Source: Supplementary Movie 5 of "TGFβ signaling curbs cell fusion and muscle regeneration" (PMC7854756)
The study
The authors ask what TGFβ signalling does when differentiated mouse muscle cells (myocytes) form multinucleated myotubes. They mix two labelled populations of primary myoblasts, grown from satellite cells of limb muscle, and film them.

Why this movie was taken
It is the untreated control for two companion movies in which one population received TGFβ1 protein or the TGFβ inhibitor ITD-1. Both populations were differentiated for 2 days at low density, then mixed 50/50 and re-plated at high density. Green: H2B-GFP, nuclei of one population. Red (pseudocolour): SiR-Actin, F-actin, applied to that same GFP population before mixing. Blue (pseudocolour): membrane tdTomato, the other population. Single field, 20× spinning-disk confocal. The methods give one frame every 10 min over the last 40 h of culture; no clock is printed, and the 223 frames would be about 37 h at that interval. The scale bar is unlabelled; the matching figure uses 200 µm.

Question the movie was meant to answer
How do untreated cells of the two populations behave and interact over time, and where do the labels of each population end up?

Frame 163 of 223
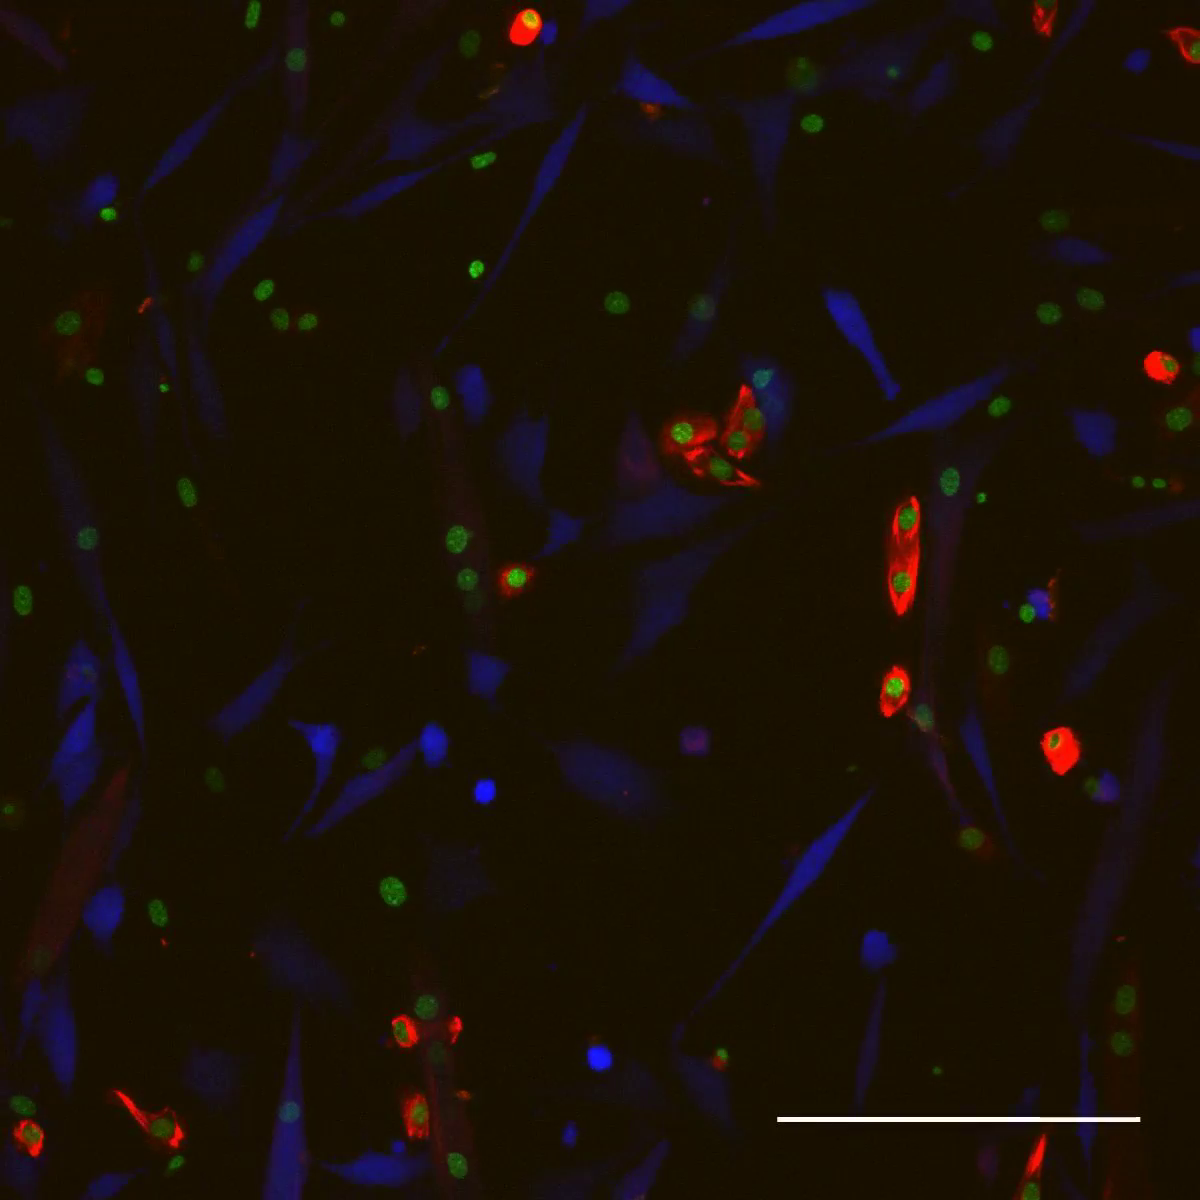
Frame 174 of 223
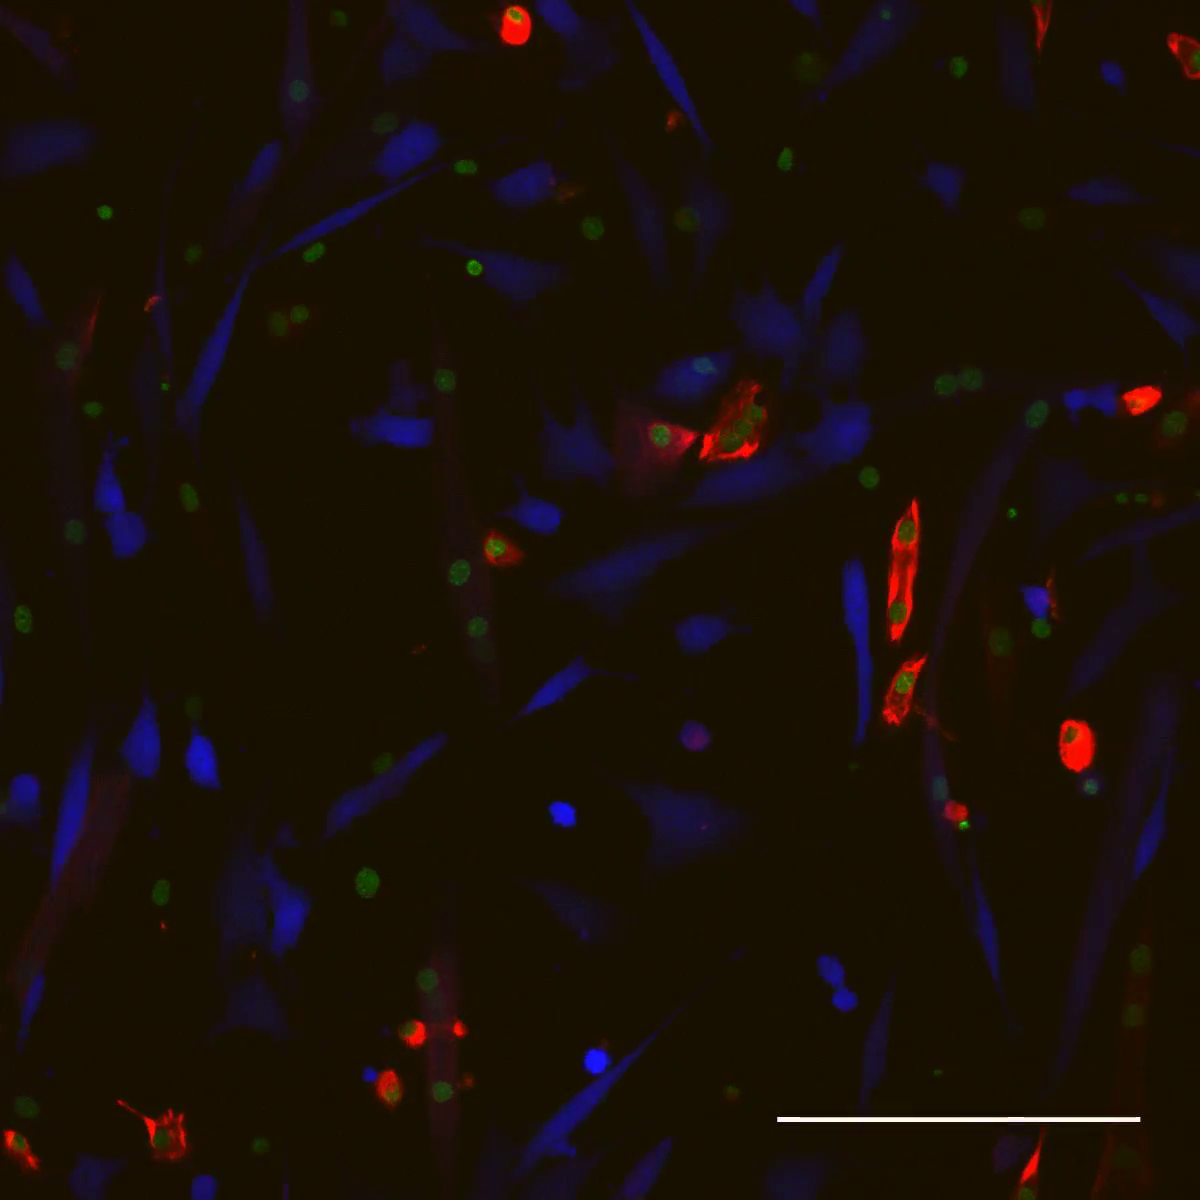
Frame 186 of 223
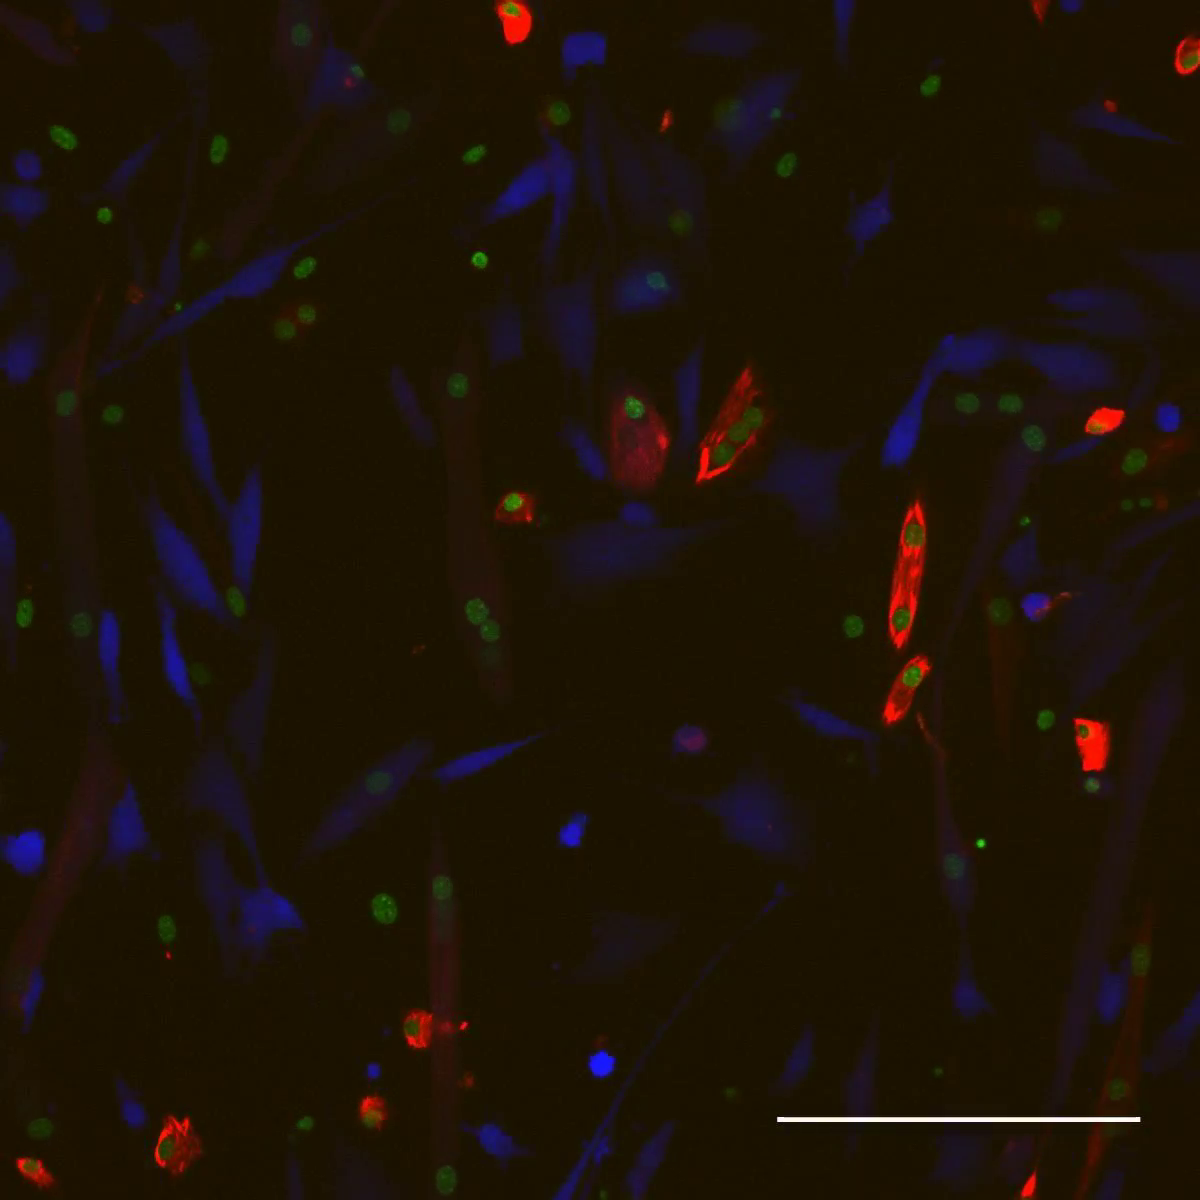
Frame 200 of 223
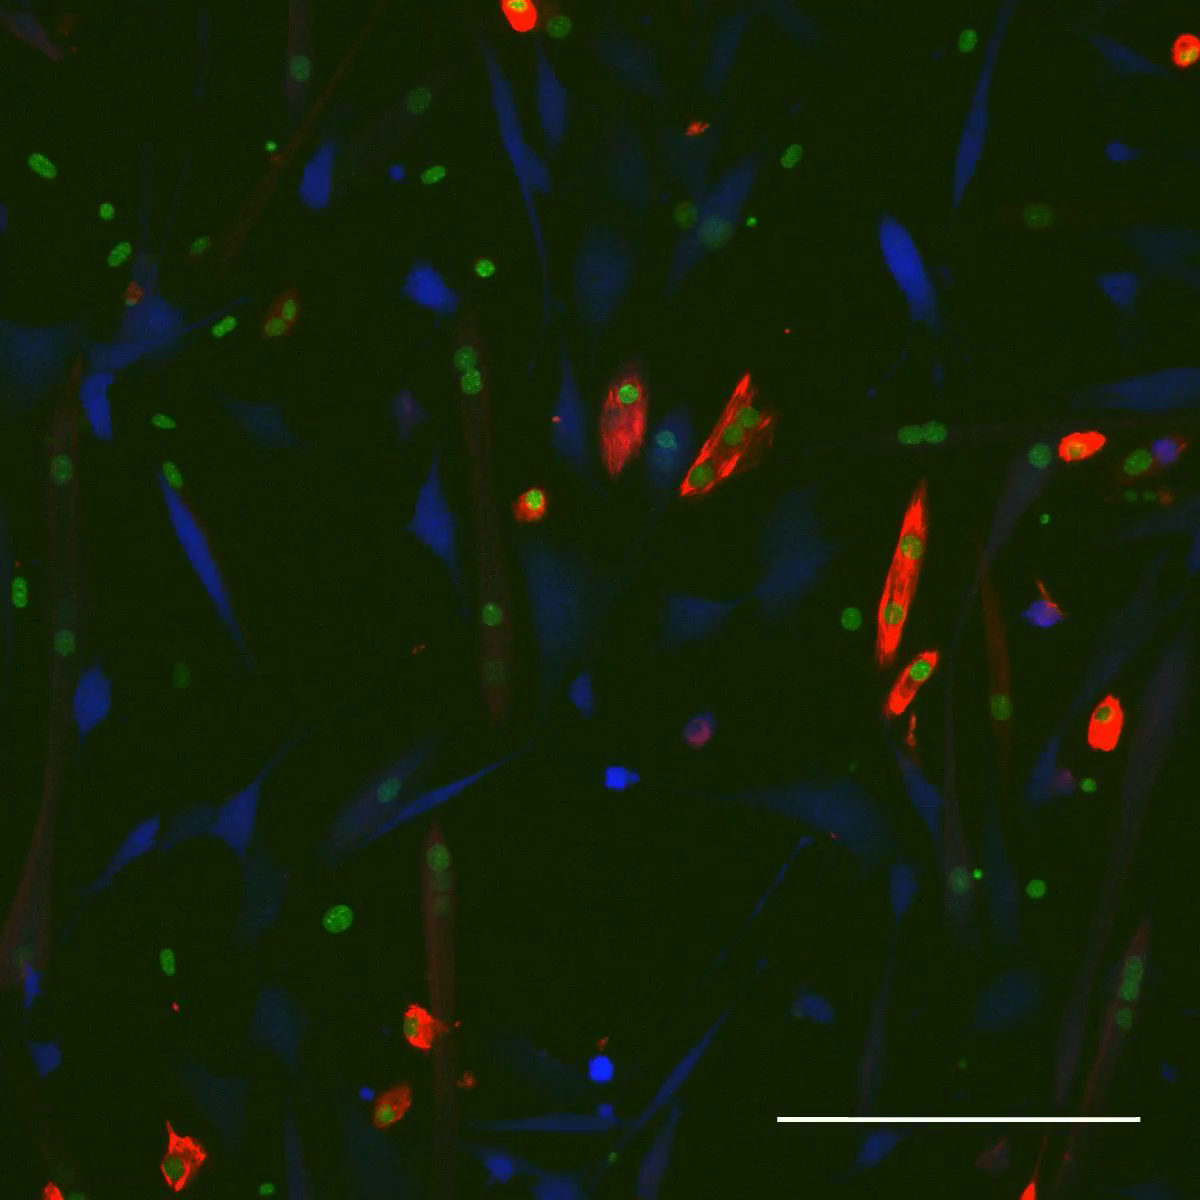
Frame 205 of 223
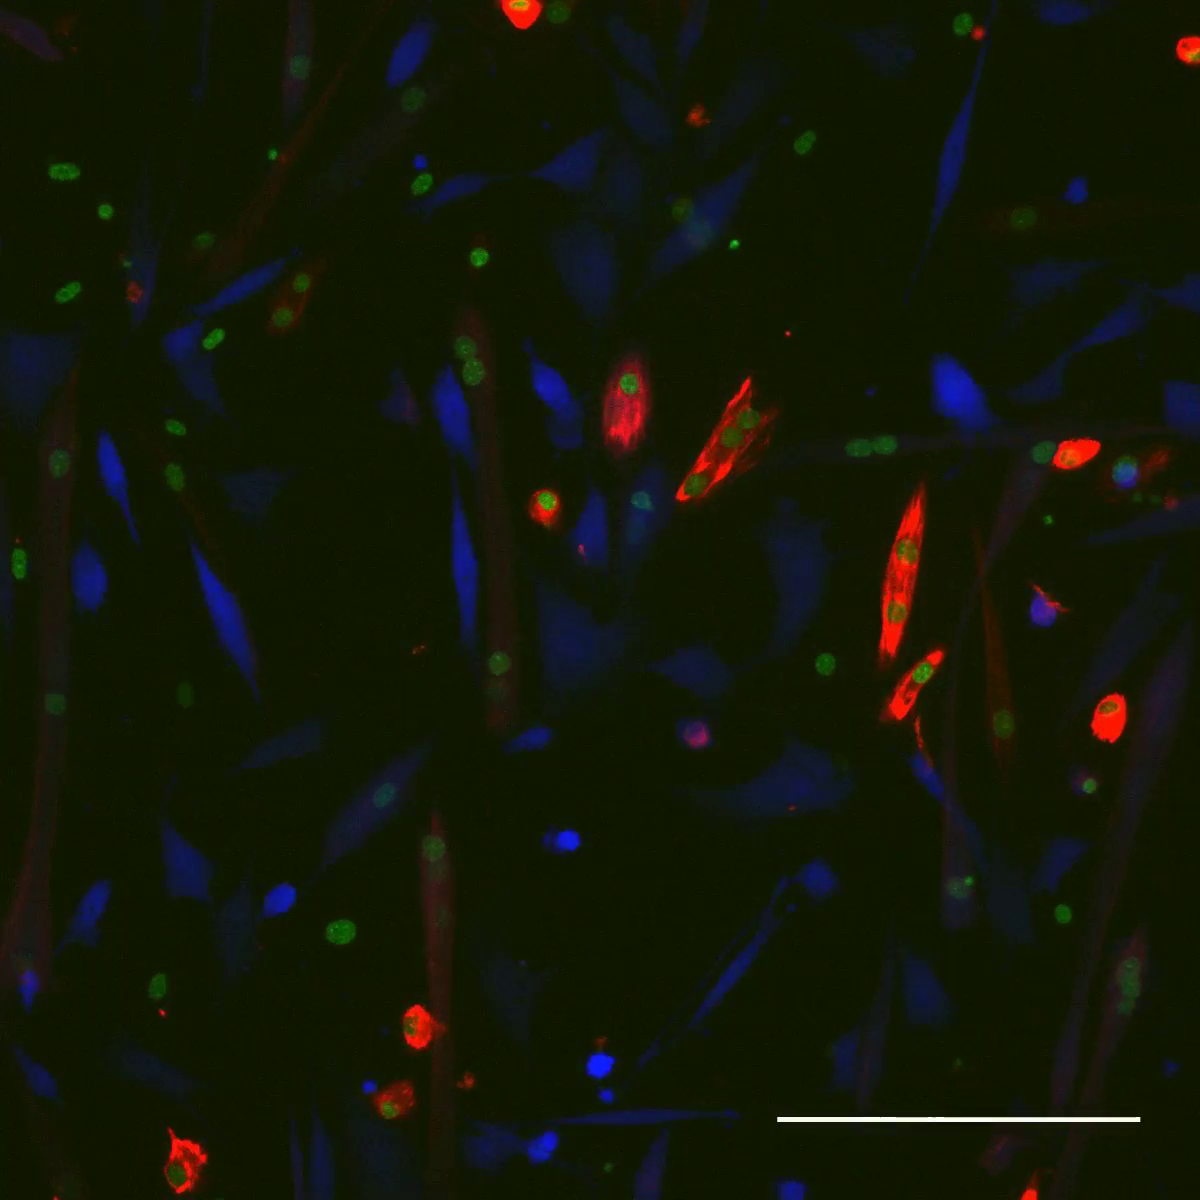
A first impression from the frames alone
Fusion may trigger resident nuclei to run away from the new joining site. Seen: around the time a GFP nucleus is taken into the syncytium's upper end, the resident nucleus leaves that region and runs about 120 µm into the lower stem in about 70 min. At the left edge, a nucleus travels about 90 µm in half an hour after two outlines become continuous. After the syncytium meets the thin process, a long-paired set of nuclei there separates from about 18 to 42 µm. Established: newly incorporated myonuclei are moved by microtubule motors, often toward the myotube centre. Inference: fusion itself may reset forces on nuclei already present, through a new microtubule array, Par/dynein recruitment, a calcium or tension pulse, or flow of cytoplasm between cells. Three events are few, and nuclei also run without obvious fusion.

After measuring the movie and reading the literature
Nuclei shuttle in muscle tubes, fusion optional
In one film, 3 of 7 scored cell joinings were followed by a run of about 100 µm by a nucleus already in the tube, but 13 of 16 nuclear runs in the same tubes began outside those moments, so a fusion trigger is not shown.

The timing evidence for a fusion trigger is equivocal and its mechanism is untested: there is no blinded scoring, microtubule label, inhibitor or faster filming. What is seen is that nuclei in these young muscle tubes make fast runs, and that most runs do not coincide with a scored fusion.

All three reported movements exist. In the syncytium, a GFP nucleus enters the upper end at frames 158-161 and the resident nucleus moves about 113 µm in 50 min into the lower stem. At the left edge, two tubes touch at frames 187-188 and the upper nucleus covers about 94 µm in 30 min. Label crosses that junction even after correcting for a display change in the same interval. But this nucleus runs towards the junction, and was already accelerating just before continuity was visible. In the thin process, the pair separates to about 41 µm and closes again; it had been apart earlier.

Controls in the same cells weaken the idea. Of 16 runs above 35 µm in 40 min, 13 start outside the scored fusion windows. The syncytium's nucleus ran 71 µm at frame 119, long before the newcomer arrived. The left-tube nucleus ran back at 196 and its neighbour ran at 206, with no new joining seen. A central tube shuttled nuclei repeatedly without gaining any.

Against my reading: 3 of 7 scored fusions were followed by the three longest runs among the scored tracks, two of them away from the joining end. Mean displacement after fusion beat shifted controls at p=0.047, although the fraction of events with a run did not (p=0.30), and 4 of 7 events gave only 8-18 µm. A nucleus left out of the test moved 48 µm after the frame-206 joining and would make the hits 4 of 7. Scoring was unblinded and cells were chosen because they ran, so this is suggestive at most.

In Movie 7, of four tube runs, one coincides with a side-branch joining, one is ambiguous and two show no fusion. Movie 6 was not scored.

In the left tube, red label spreads up while the nucleus runs down, so shared flow does not explain that run; in the syncytium flow remains possible. Motor transport is inferred.

Fig. 6 and the text and supplement passages read contain fusion counts but no nuclear tracking; Supplementary Fig. 7b was not opened. The nearest paper opened shows motor-dependent myonuclear positioning in flies. The key mammalian papers could not be opened, so absence from print is not claimed.

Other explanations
(a) Fusion triggers resident-nucleus runs (about 15%). For: as listed under AGAINST above; mean maximum 53 against a null of 35 µm, p=0.047. Against: 3 of 7 events had a run above 35 µm against a null fraction of 0.35, p=0.30; the other 4 of 7 (frames 86, 170, 125, and 206 in the thin process) gave 8-18 µm. Two statistics were tried, scoring was unblinded, and cells were chosen because they ran. The left-tube run begins at or just before visible continuity.
(b) Flow or pressure from the added cell (about 8%). For: the syncytium's thin stem fills as its nucleus passes, 160-163. Against: in the left tube, red label spreads up while the nucleus runs down. One tube each way, so unresolved for the syncytium.
(c) Tracking or display artefact (about 2%). Linking errors exist in the automatic list, but the key runs were checked frame by frame.

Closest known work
Nearest paper opened: PMC4270490 (Syd/JIP3 and JNK, Drosophila), by keyword. Same: myonuclei are positioned by kinesin and dynein. Differs: fly muscle, and no timing to fusion in the passages read. Left as new, if true: runs of already-resident nuclei timed to a joining event in mammalian cells.
Not opened: PMC6775114 (nesprin-1-alpha2 with kinesin at myotube nuclei, abstract opening); PMC11549977 (calpain-5, nuclear positioning in myoblasts, abstract opening).
Recalled only, leads not tests: Cadot et al. 2012 EMBO Rep (dynein, Cdc42, Par; nuclear movement in myotube formation) and Wilson & Holzbaur 2012 J Cell Sci (opposing motors). Title searches did not return them; a guessed id, PMC3388783, was not in the collection.

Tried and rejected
Whole-field automatic run counts were rejected as a test: link swaps and migrating single cells contaminate them. Hand-chosen tube tracks replaced them; the syncytium's resident track ends at frame 200, so its own response to the 206 joining is untested, and its second nucleus (track 109) was left out. Bulk flow: kymographs, against it in the left tube, open in the syncytium. Display change as the cause of the apparent left-tube fusion: rejected after background subtraction. A batch run on Movies 6 and 7 printed nothing; only Movie 7 was repeated. Two of the Movie 7 candidates examined (tracks 102 and 212) were not counted as tube runs: a track that follows a moving single cell, and a nucleus seen arriving with no clear tube.

